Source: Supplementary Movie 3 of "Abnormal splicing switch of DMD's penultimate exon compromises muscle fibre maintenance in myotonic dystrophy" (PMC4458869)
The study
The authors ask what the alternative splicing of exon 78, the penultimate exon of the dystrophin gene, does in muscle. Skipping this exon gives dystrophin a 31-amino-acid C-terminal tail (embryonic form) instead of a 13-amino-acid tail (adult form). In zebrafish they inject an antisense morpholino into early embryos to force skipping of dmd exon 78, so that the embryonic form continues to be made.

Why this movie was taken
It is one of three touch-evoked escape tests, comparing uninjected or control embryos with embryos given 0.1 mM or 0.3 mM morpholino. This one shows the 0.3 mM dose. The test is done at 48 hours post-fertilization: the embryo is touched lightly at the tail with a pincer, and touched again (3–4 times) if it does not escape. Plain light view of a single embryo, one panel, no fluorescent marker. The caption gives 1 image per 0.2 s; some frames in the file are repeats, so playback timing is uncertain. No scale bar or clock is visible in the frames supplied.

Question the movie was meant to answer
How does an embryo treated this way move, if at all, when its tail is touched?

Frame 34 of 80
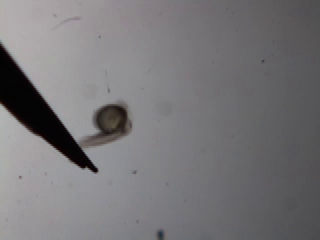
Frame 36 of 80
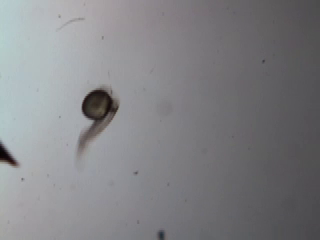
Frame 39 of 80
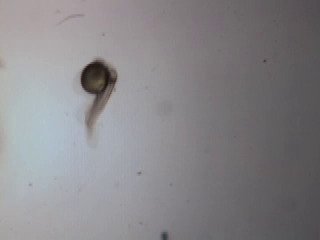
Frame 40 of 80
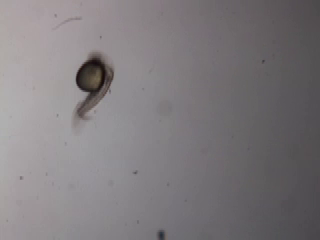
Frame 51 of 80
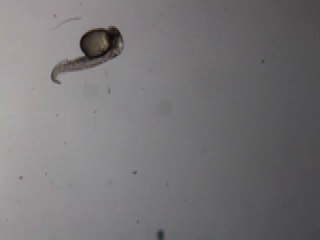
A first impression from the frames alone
The bout lasts many images but yields little distance: poor thrust per stroke and not simply a short response. Tail or head blur recurs across about eight distinct images (frames 36-47, nominally about 1.6 s if 0.2 s applies), yet the headward advance in frames 40-51 is only about two-fifths of a body length. If the later blur is muscle-driven, the spinal rhythm continues for a while after the stimulus has gone, so the shortfall lies more in propulsion (force, beat rate, body shape or drag) than in early silencing of the circuit. This is a more specific phenotype than 'reduced escape' and would fit a fault at or downstream of motor output. The earliest part is contaminated by pincer flow, and playback timing is uncertain.

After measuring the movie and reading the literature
Severely treated embryo thrashes on, travels little
In the one high-dose fish embryo filmed, the tail keeps moving for about a dozen frames after the pincer leaves while the body moves only about seven-tenths of its length, a weak-swimming pattern known from other zebrafish muscle-disease models and described in the source paper only as 'trembling'.

First, what cannot be claimed. Strokes cannot be counted, motor output and force were not recorded, and there is one bout in one 0.3 mM embryo. Why it swims poorly is untested.

What is seen is sound. After the pincer leaves, 8 of 8 distinct images (36-46) have a blurred tail, edge strength 0.042-0.080 against 0.14-0.18 before the response and after frame 48. The tail is hooked at rest. It is hooked with an extended ghost in frame 40, extended in 42-43, hooked with a ghost in 45, extended in 46 and hooked again in 48. The ghosts are not blended frames, because the yolk rim stays as sharp as at rest (0.26 against 0.27; synthetic blends 0.13-0.15). A drifting body would not repeatedly leave its resting shape, so I infer muscle-driven movement. At least two strokes are required; blur in every image suggests more.

Travel is small: 62 px in frames 36-48 and 32 px in 40-48, with a body of about 90 px, so 0.7 and 0.35 body length. From the touch it is 1.2 body lengths, partly open to pincer flow.

Timing needs correction. Every third frame is a copy, and Fig. 2c shows the same touch with an image the movie lacks between frames 34 and 36. Copies replaced real images, so the bout spans about 12 slots after release. Whether a slot is 0.2 s is doubtful.

The other movies (one embryo each) show that persistence alone is not special: the 0.1 mM embryo swims for at least 27 images, circling, at roughly 0.22 body length per image, against 0.06 per slot here. The control leaves in two images. Against the reader's title, this bout is shorter than the 0.1 mM one, so duration may add to the shortfall.

The inference to 'at or downstream of motor output' is only partly supported. Outlasting a touch is ordinary for swimming and does not show normal drive. The short hooked tail, large yolk, small head and disordered fibres leave force, shape, delay and toxicity entangled.

The paper says 'trembling' without measurement, and Fig. 2c stops before the late movement; the supplement adds only unchanged dmd mRNA. The nearest known case is the myotubularin morphant, which twitters without leaving the field despite intact fictive swimming; dystrophin-null larvae also travel less per stroke. What is left is a modest measured example, useful as a reason for high-speed filming with shape-matched controls.

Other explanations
Main-cause probabilities; muscle force 0.3 is given above.
1. Body shape and drag (short hooked tail, large yolk), muscle ordinary: 0.3. For: body 89-91 px against about 132 px in the other two embryos. Against: fibre disorder is also present at this dose; the two cannot be separated.
2. Developmental delay or general morpholino toxicity: 0.2. For: small head, little visible pigment, large yolk against the control. Against: severity tracks exon skipping and total dmd mRNA is unchanged, but neither excludes toxicity.
3. Altered neural drive: 0.15. For: motor output was not recorded; a lasting bout does not show a normal rhythm. Against: only that beating persists.
4. Short bout as the main cause: 0.05. For: about 15 slots from frame 33, against at least 27 images at 0.1 mM. Against: travel per slot is low too.
Separate question, is the movement active? Passive coasting or pincer flow is about 0.05 for frames 40-47: handling up to frame 24, including a withdrawal, shifted the yolk only about 3 px and left the tail sharp. That withdrawal may have been gentler than the one at frame 36, so flow may well contribute to frames 33-39.
Image artefact (blended frames): rejected by the sharp yolk rim.

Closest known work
Nearest: PMC2631153 (opened), myotubularin morphants at 72 hpf: weak escape contraction, then 'twittering' or diminished swimming that often fails to leave the field; touch-evoked fictive swimming recorded in muscle was intact. Same: touch assay, continued ineffective movement, and the test the reader asks for. Differs: gene, age, cause (T-tubule and excitation-contraction defects).
PMC12180146 (opened), dystrophin-null sapje and sapje-like larvae at 6-7 dpf: less distance per tail stroke, slower strokes, amplitude little changed; kinematics about as informative as twitch contractility. Differs: null mutants, older larvae, first 60 ms only.
PMC4458869 (source, opened): 'trembling', unmeasured.
Not opened, abstract openings only: PMC3870918 (dmd morpholino), PMC3917250 (dusp27 motility mutant).
Left as new: only a rough measure, in one exon-78-skipped embryo, of how long it moves against how far it goes. A search on exon 78 in zebrafish found no other paper on this manipulation.

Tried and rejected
1. Coasting or pincer flow as sole cause: rejected for frames 40-47.
2. Double tails as frame blending: rejected by yolk-rim sharpness. A two-frame regression alone was not decisive (R2 0.62-0.83).
3. My earlier wording that the tail 'reverses within one exposure': withdrawn; two positions show movement between them, not necessarily reversal. The alternation across images is the evidence.
4. Copies as harmless padding: rejected, Fig. 2c has an image missing from the file.
5. Counting strokes or beat rate: not possible.
6. Millimetres: dropped; the Fig. 2c bar would make the control about 1.3 mm, short for 48 hpf.
7. Net displacement to compare doses: rejected; the 0.1 mM embryo circles (about 429 px path, 106 px net, frames 12-27).
8. Blur score in the 0.1 mM movie: weak, one of ten swimming frames fails.
9. Whole-body masks in frames 32-34 merge with the pincer; only the yolk centre is used there.

